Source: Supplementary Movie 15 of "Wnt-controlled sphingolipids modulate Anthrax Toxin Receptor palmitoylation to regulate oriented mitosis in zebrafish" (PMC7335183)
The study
The authors use lipid measurements, gene knock-down and live imaging of zebrafish gastrulae to ask whether Wnt signalling, sphingolipids and the Anthrax toxin receptor Antxr2a have a part in positioning the mitotic spindle of dorsal epiblast cells.

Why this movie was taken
It appears to belong to the spindle-tracking set. Embryos were injected with wnt5b or sptlc1 morpholino, with or without the sphingoid base sphinganine, and with GFP-doublecortin mRNA in one of eight cells for mosaic expression. The green signal is GFP-doublecortin, used to follow the spindle and measure the position of each centrosome over time. From the movie order this is probably an sptlc1 morphant given sphinganine, but the available text does not confirm the condition. Single small panel; embryos were mounted animal pole up, so the animal-vegetal axis is vertical. No clock or scale bar is visible in the two frames seen; the frame interval is not stated for this movie.

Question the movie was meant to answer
How does the spindle's orientation relative to the animal-vegetal axis behave over time in this condition?

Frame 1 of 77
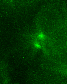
An epiblast cell in the zebrafish gastrula is organising its microtubules around two centrosomes, which GFP-doublecortin reveals because it binds the microtubules gathered there. The two bright foci each have a fuzzy halo, probably short astral microtubules, and the weaker haze around them is likely unbound reporter and sparser microtubules. The foci lie so close that their halos overlap, and no spindle-shaped body lies between them. I read this as probable prophase, with the centrosome pair still separating rather than placed on opposite sides of the nucleus, although nucleus and chromosomes are unlabelled and one frame cannot exclude a later stage.

In animal cells generally, cortical dynein pulls on astral microtubules and turns the spindle, and the spindle then sets the division plane. In dorsal epiblast cells, earlier work found that Wnt signalling and Antxr2a help align divisions with the animal-vegetal axis, Antxr2a acting through a polarised cortical cap with RhoA and actin. The experiment asks whether sphingolipids support this machinery; here sphinganine may be replacing what loss of sptlc1, an enzyme subunit starting sphingolipid synthesis, removes, but the condition is unconfirmed.

The line joining the centrosomes already lies roughly 20–25° from the animal-vegetal axis in projection. Whether it is held there or still rotating cannot yet be judged.

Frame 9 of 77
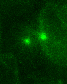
The two centrosomes are still moving apart, and their axis is swinging away from the animal-vegetal axis, from about 22° to about 75° in projection. The swing is steady, while separation is fastest early and continues slowly to about 1.6 times the starting distance. One centrosome does most of the travelling as its partner stays nearly in place, so the pair does not pivot about a fixed midpoint.

Both asters become rounder and more compact, and the less mobile one brightens most. This fits centrosomes maturing and nucleating more microtubules, although a change in focal depth could add to the brightness. No dense microtubule bridge joins them, so this is probably prophase centrosome separation rather than rotation of a finished spindle. In cultured mammalian cells kinesin-5 (Eg5) is the main motor pushing centrosomes apart, while dynein tethers them to the nuclear envelope and helps position them (PMC7262599).

This nearly perpendicular axis need not be the division axis, since cortical pulling could still turn an assembled spindle.

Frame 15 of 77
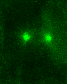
The centrosomes keep separating while their axis turns more slowly, now lying essentially perpendicular to the animal-vegetal axis. The axis goes from about 75° to about 92° in projection, roughly 3° per frame, less than half the earlier average, as the spacing grows by about another 35%, to just over twice its starting value. Both centrosomes now move: one mostly outward, the other mainly toward the same level, so the turn is shared rather than driven by a single travelling centrosome.

The initially dimmer aster brightens and rounds up to match its partner. This probably reflects similar microtubule nucleation at both poles, though it could also be rising into focus. Faint streaks run from the other aster along the edge of the hazier region and shift with it; they may be astral microtubules near the nucleus or cortex, or a neighbour's border.

The gap stays dark, so prophase separation remains the best reading. No turn back toward the animal-vegetal axis has begun; any such alignment would have to come later.

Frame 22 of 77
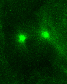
The centrosome pair has stopped turning, finishes spreading, then begins to swing back toward the animal-vegetal axis. The axis holds at about 91–94° in projection for most of this interval while spacing grows another 20% or so. Over the last two frames it drops to about 82°, retracing the earlier swing by more than the frame-to-frame jitter. The centrosome beside the hazier region does most of this, moving inward and toward the animal side, so the spacing falls by over a tenth.

Unequal pulls on the two asters could cause that abrupt inward shift; one pole tilting out of the focal plane would also shorten the projected distance. The gap between the poles is as dark as before, or slightly darker, so neither nuclear envelope breakdown, an assembled spindle nor cortical steering is shown.

The streak beside that aster persists and runs far beyond it, favouring a cell border or cortical microtubules over astral fibres alone.

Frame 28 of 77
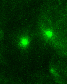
The centrosome pair stays nearly perpendicular to the animal-vegetal axis for most of this interval, then tilts back toward it. The axis wavers around 79–85° in projection and reaches about 71° in the last frame. There the poles move in opposite directions, the centrosome beside the hazier region animalward and its partner further vegetalward, so the pair itself turns, though one frame cannot show that this will last.

Spacing rises, dips by over a tenth and recovers, ending slightly wider. Such reversible shortening fits unequal tugging on the asters or rocking in depth better than a one-way step in spindle assembly. With still no dense bridge, the turn could be cortical pulling or late prophase repositioning.

An elongated patch of GFP-doublecortin also appears vegetal to the pair and moves steadily nearer. It is probably microtubules in a neighbouring cell shifting during gastrulation, and nothing visibly links it to either aster.

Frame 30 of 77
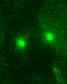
The centrosome pair does not keep the animal-vegetal tilt it had just gained: its axis springs back from about 71° to 78° in projection within one frame and then holds. The poles spread outward in that same step, widening their spacing by roughly 12%, so the tilt looks like part of the ongoing rocking rather than the start of sustained alignment. Brief, unequal pulls on the two asters would explain this, though depth changes could contribute.

In the following frame both centrosomes shift vegetalward by a similar amount, with spacing and angle almost unchanged. The neighbouring GFP-doublecortin patch does not follow, which argues against drift of the whole field; probably the cell is moving, or its centrosomes are shifting together around the nucleus.

That patch lengthens and stops approaching in step with the pair, supporting a separate cell. The gap between the asters remains dark, so a finished spindle is still not evident.

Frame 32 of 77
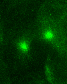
The centrosome pair is turning back toward the animal-vegetal axis again, and this time both steps go the same way: from about 78° to 73° to 66° in projection, past the 71° it reached and lost earlier. The poles take turns. First the centrosome beside the hazier region moves animalward, then its partner drops vegetalward as the first shifts slightly inward. Spacing falls only about 6%, so this is mainly rotation. Opposed movements fit pulling on each aster from opposite sides of the cell, probably by cortical dynein, but two frames cannot separate the start of alignment from a larger rock.

The partner aster loses its roundness and its bright core stretches toward the vegetal side, perhaps because its microtubules are being reorganised or tugged unevenly. The dark gap still shows no dense bridge, so a finished spindle is not evident.

The neighbouring GFP-doublecortin patch resumes steady travel, now sideways beneath the pair. Its pause was therefore brief, and its motion does not match either pole's.

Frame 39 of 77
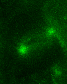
The cell has probably just broken down its nuclear envelope and begun building a spindle. GFP-doublecortin abruptly fills the previously dark gap between the poles in the last frame, with two faint bands fanning from the vegetal-side centrosome toward its partner around a slightly darker middle. Unbound reporter entering the former nucleus could add haze, but the banding favours microtubules. The earlier separation and rocking of the centrosomes therefore belong to prophase.

The turn toward the animal-vegetal axis survives: the axis moves from 66° to about 62° in one frame, holds there, then reaches about 58° as the bridge appears. Spacing grows by over 20% overall, and the vegetal-side pole makes most of the final move. Outward pulling on both asters, perhaps by cortical dynein, would fit.

Both asters dim, the animal-side one most, through microtubule redistribution or defocusing, while a band reaching outward from it sharpens, leaving astral fibres and a cell border both possible.

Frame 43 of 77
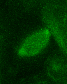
The cell has now built a dense bipolar spindle, confirming that nuclear envelope breakdown had occurred by about frame 39. GFP-doublecortin first thickens as a band along the vegetal flank, then as a lens with a dimmer centre, and by the last two frames it fills a broad, tapered body. Microtubules probably grew around the chromosomes before penetrating among them, with motors focusing their ends at the poles. Both asters fade as the body brightens, which fits microtubules being redistributed from astral arrays into the spindle. This looks like prometaphase; without a chromosome label, metaphase cannot be claimed.

The axis stays around 58–63° from the animal-vegetal axis during assembly, then drops to about 50° in the final frame with little length change. This is the first turn of an assembled spindle, consistent with cortical pulling, though its persistence is untested.

The animal-side pole retracts slightly while the outer band stays put and a dark gap opens between them, so that band is probably a neighbour or cell border rather than astral fibres.

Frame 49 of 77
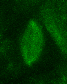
The assembled spindle now rotates as a unit until it lies almost along the animal-vegetal axis. The turn that began at frame 43 continues in every frame, taking the axis from about 50° to 5–8° in projection. It starts at about 4–6° per frame and mostly runs at 7–10° after that. The two poles sweep in opposite directions while the spindle centre moves little, which implies a torque acting on both ends, unlike the one-sided centrosome travel in prophase. Cortical dynein pulling on astral microtubules is the likely source, perhaps at polarised Antxr2a-dependent sites, but neither is labelled here.

The outer band does not turn with the spindle, so the field is not rotating and the band is not astral. Whole-cell rotation is less excluded.

The poles also move some 15–20% farther apart without the body narrowing, through spindle growth, outward pulling or levelling into the focal plane. No midzone gap suggests anaphase. Whether the spindle stops here or overshoots remains open.

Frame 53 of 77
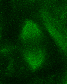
The cell has entered anaphase, with its spindle already close to the animal-vegetal axis. GFP-doublecortin dims across the spindle middle one frame before the end, then in the last frame the body resolves into two pole-capped masses separated by a weakly labelled midzone. The poles begin to move outward as the middle first dims and continue as it empties, lengthening the spindle by roughly 12–15% over these two frames after no net change. The kinetochore microtubules have probably shortened toward each pole as sister chromatids parted (anaphase A), while the poles separate (anaphase B) by midzone sliding or cortical pulling. Chromosomes are unlabelled, but a loss of focus would not readily empty only the middle.

Sustained rotation ends first: the axis holds about 6–7° short of alignment for one frame, makes a single further step of 8–9° through alignment, then pauses 2–3° past it as the middle dims, and reaches about 5–8° past it as the halves part. The spindle therefore slightly overshoots but stays near alignment as chromosome separation begins. The full, aligned spindle of the preceding frames was probably metaphase, which would make the sustained rotation end around that stage.

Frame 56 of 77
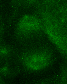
The cell moves deeper into anaphase, with its two half-spindles shortening toward the poles and leaving the midzone almost empty of GFP-doublecortin. The centres of the two masses move roughly a third farther apart, while the poles separate only about 10%. Most of the change is therefore inward edges retreating poleward, as expected when kinetochore fibres shorten in anaphase A, with a smaller anaphase B component. Pole movement is fastest in the first frame and comes mainly from the animal-side pole; the vegetal-side pole barely advances.

Both masses flatten from tapered caps into broad, dimmer patches, probably as polar microtubules disassemble and splay, although defocusing could contribute. No bright central bundle appears, so any midzone microtubules are sparse or poorly labelled by this reporter.

The axis drifts from about 5° to 10–12° past alignment, mostly in the first frame, then nearly settles. Elongation thus largely preserves the near animal-vegetal orientation. No furrow can be judged because the membrane is unlabelled.

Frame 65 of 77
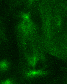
The cell moves from late anaphase into probable telophase, dismantling its half-spindles and rebuilding microtubule arrays at the poles. GFP-doublecortin first dims and splays, with streaks fanning toward the vegetal edge of the vegetal-side mass. That edge then separates into a bright bar across the spindle axis, while a compact focus emerges at the animal-side pole. Falling Cdk1 activity probably permits this regrowth. Cortical pulling may flatten the vegetal-side centrosome, or its centrioles may be separating early; the reporter cannot distinguish these.

A small tuft remains inside the bar across a dark gap, possibly midzone-facing microtubules on the far side of a reforming nucleus. Faint signal now links the two halves, and the neighbouring hazy region approaches near their equator. Furrow ingression could explain both, but the membrane is unlabelled.

The poles separate only about 5% further, and their axis stays about 8–11° past alignment, so mitotic exit preserves the orientation.

Two spots on the opposite side brighten and move vegetalward together at constant spacing, probably a neighbour's centrosomes.

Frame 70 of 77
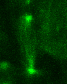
The cell is reorganising its microtubules into two compact polar arrays, consistent with later telophase. The vegetal-side bar draws into a single bright focus over about four frames, and the animal-side focus brightens alongside it. Because the bar condensed rather than splitting in two, early centriole separation now looks less likely than a temporarily flattened centrosome that is recovering.

The inner tuft first joins that pole through a thin stalk, closing the dark gap along the axis, and by the end tapers into a column running faintly toward the sister pole. New microtubules probably grow inward beside the reforming nucleus, so I would no longer place the nucleus squarely in that gap. The narrowed column could also reflect furrow ingression, but no midbody-like bundle appears.

The poles stop separating and draw back about 6–7%, perhaps as outward cortical pulling weakens, although tilt could contribute. Their axis eases from about 8° to 3–5° past alignment, so mitotic exit keeps the near animal-vegetal orientation.

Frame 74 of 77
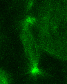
The cell continues telophase, with a band of microtubules running without a break between the two poles. GFP-doublecortin brightens modestly along this band while its animal-side half narrows by roughly a third and resolves into parallel strands; it bows to one side and stays broad at mid-length. This is probably the central spindle left between the daughters, together with microtubules passing beside the nuclei, being gathered before it reaches a midbody. Furrow ingression could be doing the gathering, but no pinched midbody bundle is visible and the membrane is unlabelled. A dark pocket emerges inside the bend beside the animal-side pole, perhaps a reforming nucleus excluding the reporter, or a gap next to the neighbour.

The animal-side focus spreads sideways, dims and looks uneven, so its centrioles may be separating, though defocusing could do the same. The vegetal-side focus stays compact, with fine, probably astral, fibres reaching outward.

The poles draw about 4% closer, mostly early. Their axis reaches near alignment by frame 72, then returns to about 5–6° past it: a small wobble that leaves the orientation intact.

The neighbour's two spots give way abruptly to one broad mass, perhaps its own nuclear envelope breakdown and spindle assembly, but it is only partly in view.

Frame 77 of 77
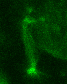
The cell ends the movie still remodelling its telophase microtubules, with the poles almost stationary and their axis held about 4–6° past animal-vegetal alignment. The connecting band, probably the central spindle, narrows at mid-length by about a third and straightens, as microtubules bundle between the daughters or a furrow gathers them, but it shows no local pinch or midbody, so completed cytokinesis is not shown.

The animal-side array dims and stretches further into a crossbar over the dark pocket, and the vegetal-side focus becomes slightly broader and patchier. Both centrosomes may be loosening or separating their centrioles, though defocusing could contribute. A faint patch beside the crossbar and a spot that approaches it from the animal side, then halts, have no clear link to this cell.

Overall, the axis swung to nearly perpendicular during prophase and came partway back; the assembled spindle then completed alignment and kept it within about 12° through anaphase and telophase. Directed orientation forces probably acted on this spindle, but a single spindle can also end near the axis by chance, so one projected division of unconfirmed treatment cannot establish sphinganine rescue.

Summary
The epiblast cell builds its mitotic spindle from two microtubule-organising centrosomes, then turns it before dividing its chromosomes. GFP-doublecortin shows the centrosomes separating in prophase (frames 1–22) while their axis swings from about 22° to 92° from the animal-vegetal axis. They rock and turn partway back, reaching about 58° by frame 39, when microtubules enter the gap, probably at nuclear envelope breakdown. A dense spindle forms by frame 43 and rotates as a unit from about 50° to 5–8° by frame 49. Cortical dynein pulling on astral microtubules is the likely source of torque, but neither dynein nor the cortical machinery is labelled. Anaphase begins at frames 52–53, when the spindle middle dims, the poles move outward and the half-spindles part; the midzone is nearly empty by frames 54–55. Polar arrays regrow from about frame 62, and a band of microtubules, probably the central spindle, then links them and narrows (frames 70–77). The axis ends about 4–6° past alignment. Completed cytokinesis is not shown. The frame interval is unknown, so durations and speeds are too.

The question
The spindle reached near animal-vegetal alignment and kept it. The centrosome axis first turned nearly perpendicular (frames 1–22) and came partway back by frame 39. The assembled spindle did the decisive turning between frames 43 and 49, every step in the same direction, passed slightly through alignment by frame 51, and stayed within about 12° through frame 77. This resembles the sequence the authors describe for wild-type epiblast cells, a variable early axis followed by directed rotation onto the animal-vegetal axis, whereas they report random fluctuation in wnt5b morphants. Alignment is not universal in this set: in Supplementary Movie 14, if mounted the same way, the spindle stays about 72–85° from that axis from assembly to the end. The movie therefore answers the descriptive question clearly for one cell, in projection. It answers the treatment question only partly at best: the condition is unconfirmed, tilt in depth is unmeasured, and this panel holds no control or untreated morphant. Sphinganine rescue would need many cells compared across conditions.

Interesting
First, anaphase became visible soon after sustained rotation ended near alignment (frames 49–52). Alignment might influence anaphase timing, or both could follow independent clocks. In Supplementary Movie 14 the spindle halves part although the axis is nearly perpendicular, so animal-vegetal alignment is probably not required for anaphase. Whether misalignment delays it is untested; blocking rotation with a dynein inhibitor or Antxr2a loss, with labelled chromosomes, would test this.

Second, prophase centrosomes rocked with uneven movements, whereas the assembled spindle turned by opposed, sustained pole movement. Bridging microtubules may couple the poles so that cortical pulls become torque. I am fairly confident of the contrast, less so of its cause. Laser-cutting asters or the spindle body, with three-dimensional tracking, would separate these forces and exclude whole-cell rotation.

Third, the polar arrays rebuilt differently: the vegetal-side bar condensed into a focus (frames 65–70), while the animal-side focus later spread (frames 71–77). In C. elegans embryos, cortical pulling stretches and fragments pericentriolar material at mitotic exit (PMC5829501), so unequal pulling could do this; unequal centrosome maturation or staggered centriole separation are alternatives. Confidence is low because focal depth could contribute; centrin and pericentrin markers would test it.

